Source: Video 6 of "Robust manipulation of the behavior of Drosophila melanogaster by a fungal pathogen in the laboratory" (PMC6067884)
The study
The authors isolated a strain of the insect-pathogenic fungus E. muscae ('Berkeley') from wild Drosophila, set up infection of lab-reared Drosophila melanogaster (wild-type CantonS), and describe the infection, the behaviour of the flies and the fungal structures that form after the fly dies.

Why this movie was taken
It is part of the description of the fungus on dead flies. After death, stalk-like conidiophores emerge through the cuticle, and each forms one primary conidium (spore) at its tip. A fly killed by the fungus was mounted in agar on a glass slide so that conidiophores and conidia were in view, and filmed with a high-speed camera on a microscope with a 5x objective. The image is a single greyscale panel with no fluorescent marker described. Arrowheads, where present, mark a conidium and conidiophore of interest. Captured at 54,000 frames per second (about 18.5 µs between captured frames) and played at 5 frames per second; the file may repeat frames. Scale bar 25 µm (black bar, lower left).

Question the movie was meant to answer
What happens to a primary conidium and its conidiophore during the filmed interval, and how fast?

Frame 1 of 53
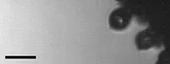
The system is a fungal launching apparatus on a fly cadaver. After killing its host, *E. muscae* pushes conidiophores out through the cuticle, and each stalk, a fluid-filled, walled cell, forms one multinucleate primary conidium at its tip. From other work on *Entomophthora*, water uptake builds turgor in the conidiophore until the spore attachment gives way. The stalk then acts as a pressurised cannon, ejecting the spore with some of its cytoplasm, which coats the spore and helps it stick to a new host. Discharge carries the spore through the still air next to the cadaver, so a non-motile cell can reach another fly. At about 18.5 µs between captured frames, the recording can test how abruptly stored pressure becomes motion, and what happens to the stalk.

At this moment the visible structures appear loaded but undischarged. Two rounded bodies, probably conidia, project from the opaque mass of fungus and fly, and the air in front of them holds no spore or ejected fluid. The more exposed one is about 17–18 µm across, with a smooth, taut outline; its central bright spot is probably light refracted through a rounded cell. Its conidiophore is hidden against the mass, so turgor is inferred, and one frame cannot show which spore, if either, will fire.

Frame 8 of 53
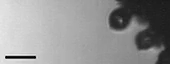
The launching apparatus stays loaded and still: neither probable conidium swells, tilts or separates from the fungal mass, and no spore or cytoplasm enters the air in front of them. The file repeats its captures, so frames 1 to 8 hold only two distinct instants, one step of about 18.5 µs. Water uptake and wall stretching in a conidiophore probably take seconds or longer, so turgor could be steady or still rising here without any measurable change in outline.

The stillness therefore cannot show how close either stalk is to its failure point. It does give a short baseline: between these two captures the spore attachments show no gradual slippage at this resolution, and the wall and the junction at the spore's base are presumably holding whatever pressure lies behind them.

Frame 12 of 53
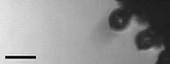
The more exposed conidium is being discharged now, caught at the moment its attachment fails. A faint shadow, about as wide as the spore, reaches about 22 µm into the air directly away from the fungal mass, while the spore's outline still sits in place, barely paler. The shadow is darkest beside the spore and fades evenly with distance, as expected if the spore stayed attached for most of one exposure and then shot forward before it ended. Two blended captures would instead leave a ghost with a definite edge. Ejected cytoplasm alone is a weaker alternative, since the shadow matches the spore's width.

Next to the spore the shadow has a little under a third of the spore's own contrast, so the flight probably filled about that share of the exposure. An exposure lasting the full 18.5 µs would allow about 5 µs for 22 µm, roughly 4 m/s; a shorter exposure would mean a faster launch. With no earlier creep or tilt seen, this suggests that the junction gives way suddenly, letting stored turgor, still inferred, accelerate the spore. The neighbouring conidium does not move.

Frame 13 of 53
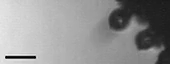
The fungus shows no new step in discharge here. The diffuse shadow keeps the same position, width and faintness, and the conidium outline and its neighbour are unchanged. This is the same captured instant repeated in the file, so no biological time has passed.

A real pause is hard to explain. A spore launched at about 4 m/s would cover some 75 µm, over four times its own width, in another 18.5 µs. By a simple drag estimate, air would need around a millisecond to slow it, so it should not stop dead this close to its stalk. The stillness therefore neither supports nor weakens the reading that the attachment has just failed. The next distinct capture should test it: if the conidium has left, its place at the stalk tip should be empty or hold only the spent conidiophore or ejected fluid.

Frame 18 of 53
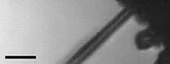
The conidium has been shot off and its conidiophore is venting through the opened tip: a straight column of fluid, almost certainly cytoplasm, now runs from the fungal surface, through the place the spore occupied, and out of view along the path of the earlier shadow. This confirms that the attachment failed: lit air now lies on both sides of the jet where the spore had blocked the light. The column is about 8–9 µm wide, roughly half the spore's width, with sharp dark edges and a lighter core, as expected of a refracting liquid jet rather than a motion-blurred spore. A fainter fringe, nearly as wide as the spore, flanks its outer part and may be blur from the departing spore or a sheath of spray.

More than 60 µm of jet is visible. As a solid cylinder it would hold about 3,700 µm³, more than a 17 µm spore, so the stalk is the likely source. Turgor and wall recoil probably drive it.

The spore and the jet front must have left the view within one 18.5 µs capture interval. That requires at least 2–3 m/s, compatible with the roughly 4 m/s suggested by the launch blur. The neighbouring conidium stays attached.

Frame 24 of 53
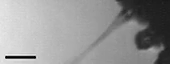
The conidiophore has spent most of its driving pressure. The thick jet has given way to a thin strand of fluid, broad at the opened tip and tapering outward from about 9–10 µm to 3–4 µm. Outflow has probably dropped sharply as the wall recoiled and turgor fell, while fluid already moving keeps going and draws the tail into a thread. The strand stays continuous rather than beading, perhaps because the cytoplasm is viscous or still being stretched; its faintness could partly reflect motion during the exposure.

Each capture is shown about six times, so the thick jet collapsed to this strand within one interval of roughly 18.5 µs. The seat where the spore sat is now crossed only by pale fluid. A small, ragged structure with a lighter centre sits at the base of the strand, about 10 µm nearer the fly than the spore's centre had been. It is probably the ruptured tip with residual cytoplasm, and its flank reaches into space that was lit air one capture earlier, so material is gathering there. The neighbouring conidium is undisturbed.

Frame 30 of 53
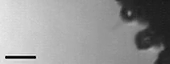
The discharge is essentially over: the conidiophore has stopped feeding fluid into the air, presumably because its turgor is spent. The long strand is gone, leaving a faint wisp about 10–13 µm long on the jet's path, probably the last thinning cytoplasm. In one capture interval, about 18.5 µs, at least 45 µm of strand cleared by flying on or thinning and breaking up below visibility.

A rounded body about 14 µm across, with a central bright spot, now stands at the base of the jet. It is not the launched spore: it is smaller, its centre lies about 10 µm nearer the fly, and the air where the spore sat is clear. Nor is it likely to be an unfired conidium that had been hidden behind the spore or jet, because part of the space it fills was lit air while the jet was flowing. It has grown out of the ragged tip, so it is probably cytoplasm retained on the fired tip, or the tip itself rounding up as outflow ends. The neighbouring conidium remains in place.

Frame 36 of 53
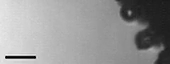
The fungus has finished this discharge: the last cytoplasm has left the air beside the cadaver, and no stalk is visibly supplying more. The faint wisp is gone, having flown on, thinned below visibility or been drawn back to the surface. With each capture shown about six times, everything from the first shadow to clear air took about four intervals, roughly 75 µs.

The rounded body at the base of the jet's path now has a fuller, smoother outer edge and measures about 16 µm across, with its central bright spot nearly unmoved. This fits soft material relaxing on the fired tip: by a rough estimate, surface tension would round a drop this small within several microseconds, faster than one capture interval. A swollen, elastic tip wall settling after the pressure drop would look similar, and the movie cannot separate the two. The neighbouring conidium shows no sign of firing.

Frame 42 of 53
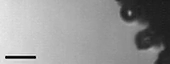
The fungus is quiet again: no new fluid leaves the cadaver, the air along the jet's path stays clear, and both rounded bodies hold their outlines. This is one further capture interval of roughly 18.5 µs, so the clear-air state has now persisted into a second capture. That supports a single, brief emptying rather than pulsed ejection from the same stalk.

The body on the probable fired tip neither sags nor wobbles measurably. Its central spot is slightly brighter, which could mean that its surface is still smoothing into a better lens, but the change is small. This stability suits a droplet of viscous cytoplasm, which at this size would probably have damped its oscillations within a few tens of microseconds, and equally a rounded, walled tip. The neighbouring conidium remains attached, so any recoil from the discharge has not visibly triggered it.

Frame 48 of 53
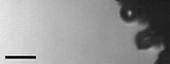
The fungus stays at rest after its discharge: no stalk releases more fluid, the air along the jet's path remains clear, and neither rounded body visibly shifts or changes outline. This is the third clear-air capture, about 37 µs after the first. The stalk that fired has therefore probably lost its driving pressure. Rebuilding turgor by water uptake would take far longer than this, and a conidiophore is thought to discharge only one primary conidium.

The body at the base of the jet's path has stopped changing, which suits a settled remnant on the fired tip, either retained cytoplasm or the rounded tip itself; the movie cannot tell these apart. The neighbouring conidium stays attached. The speed from the spore's disappearance, 2–3 m/s, is a lower limit, because both the spore and the jet front left the view between captures. The launch blur points to about 4 m/s or more, and other work gives an initial velocity of 10 m/s for this fungus [PMC8588673].

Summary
*E. muscae* launches its spores with pressurised stalks. Pressure is thought to build in each conidiophore until the spore junction fails, ejecting the conidium with cytoplasm [PMC8588673]. The file shows each capture (18.5 µs) about six times, giving nine captures in all. The exposed conidium, about 17 µm across, stayed still for two captures. At frame 12 (time 0) a spore-wide motion blur reached about 22 µm ahead of it as the attachment failed. By frame 18 (about 18 µs) the conidium was gone and a fluid column extended beyond view. By frame 24 (about 37 µs) this had thinned to a tapering strand still joined to the opened tip; at frame 30 (about 56 µs) only a wisp remained, and by frame 36 (about 74 µs) the air was clear and stayed clear.

As the jet died, a new rounded body formed at its base between frames 24 and 36. It is slightly smaller than the launched spore and its centre is about 10 µm nearer the fly. The original conidium did leave; its neighbour did not.

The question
The conidium is shot off its conidiophore, which vents a jet of probable cytoplasm and is spent within about 75 µs. The movie answers this partly. Frames 1, 12 and 18 show loss of the spore; frames 18 to 36 show the jet forming, thinning and clearing. The spore left within one capture interval of its first visible motion. Moving out of view between frames 12 and 18 implies at least 2–3 m/s. The depth of the blur at frame 12 suggests about 4 m/s if the exposure filled the whole interval, and more if it was shorter. Both are compatible with the 10 m/s reported for this fungus [PMC8588673]. The spore was never resolved in free flight, and the stalk's wall and pressure were hidden, so exact speed and turgor-driven recoil remain inferred.

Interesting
1. The rounded body left at the fired tip, 14 µm across at frame 30 and about 16 µm from frame 36, is probably retained cytoplasm or the rounded conidiophore tip. Its bright spot coincides with the ragged tip at frame 24, and part of the space it fills was lit air at frame 18, so a stationary unfired conidium hidden behind the first does not fit. Moderate to high confidence that it formed after firing, low on which of the two it is. Side-on filming with wall and nuclear dyes would separate them.

2. The visible column at frame 18 would hold about 3,700 µm³ as a solid cylinder, more than the spore's roughly 2,800 µm³, and the strand did not visibly bead. The stalk may discharge much of its contents, and viscous or elastic cytoplasm may delay break-up. Low to moderate confidence, since blur affects width. Faster, shorter exposures and measurements of stalk volume and cytoplasmic viscosity would test it.

3. The neighbouring conidium, about 27 µm away, did not fire. Stalks may reach failure independently, spreading discharge over time. Low confidence from one event and about 110 µs after launch. Timing many discharges per cadaver would show whether neighbours fire randomly or in clusters.

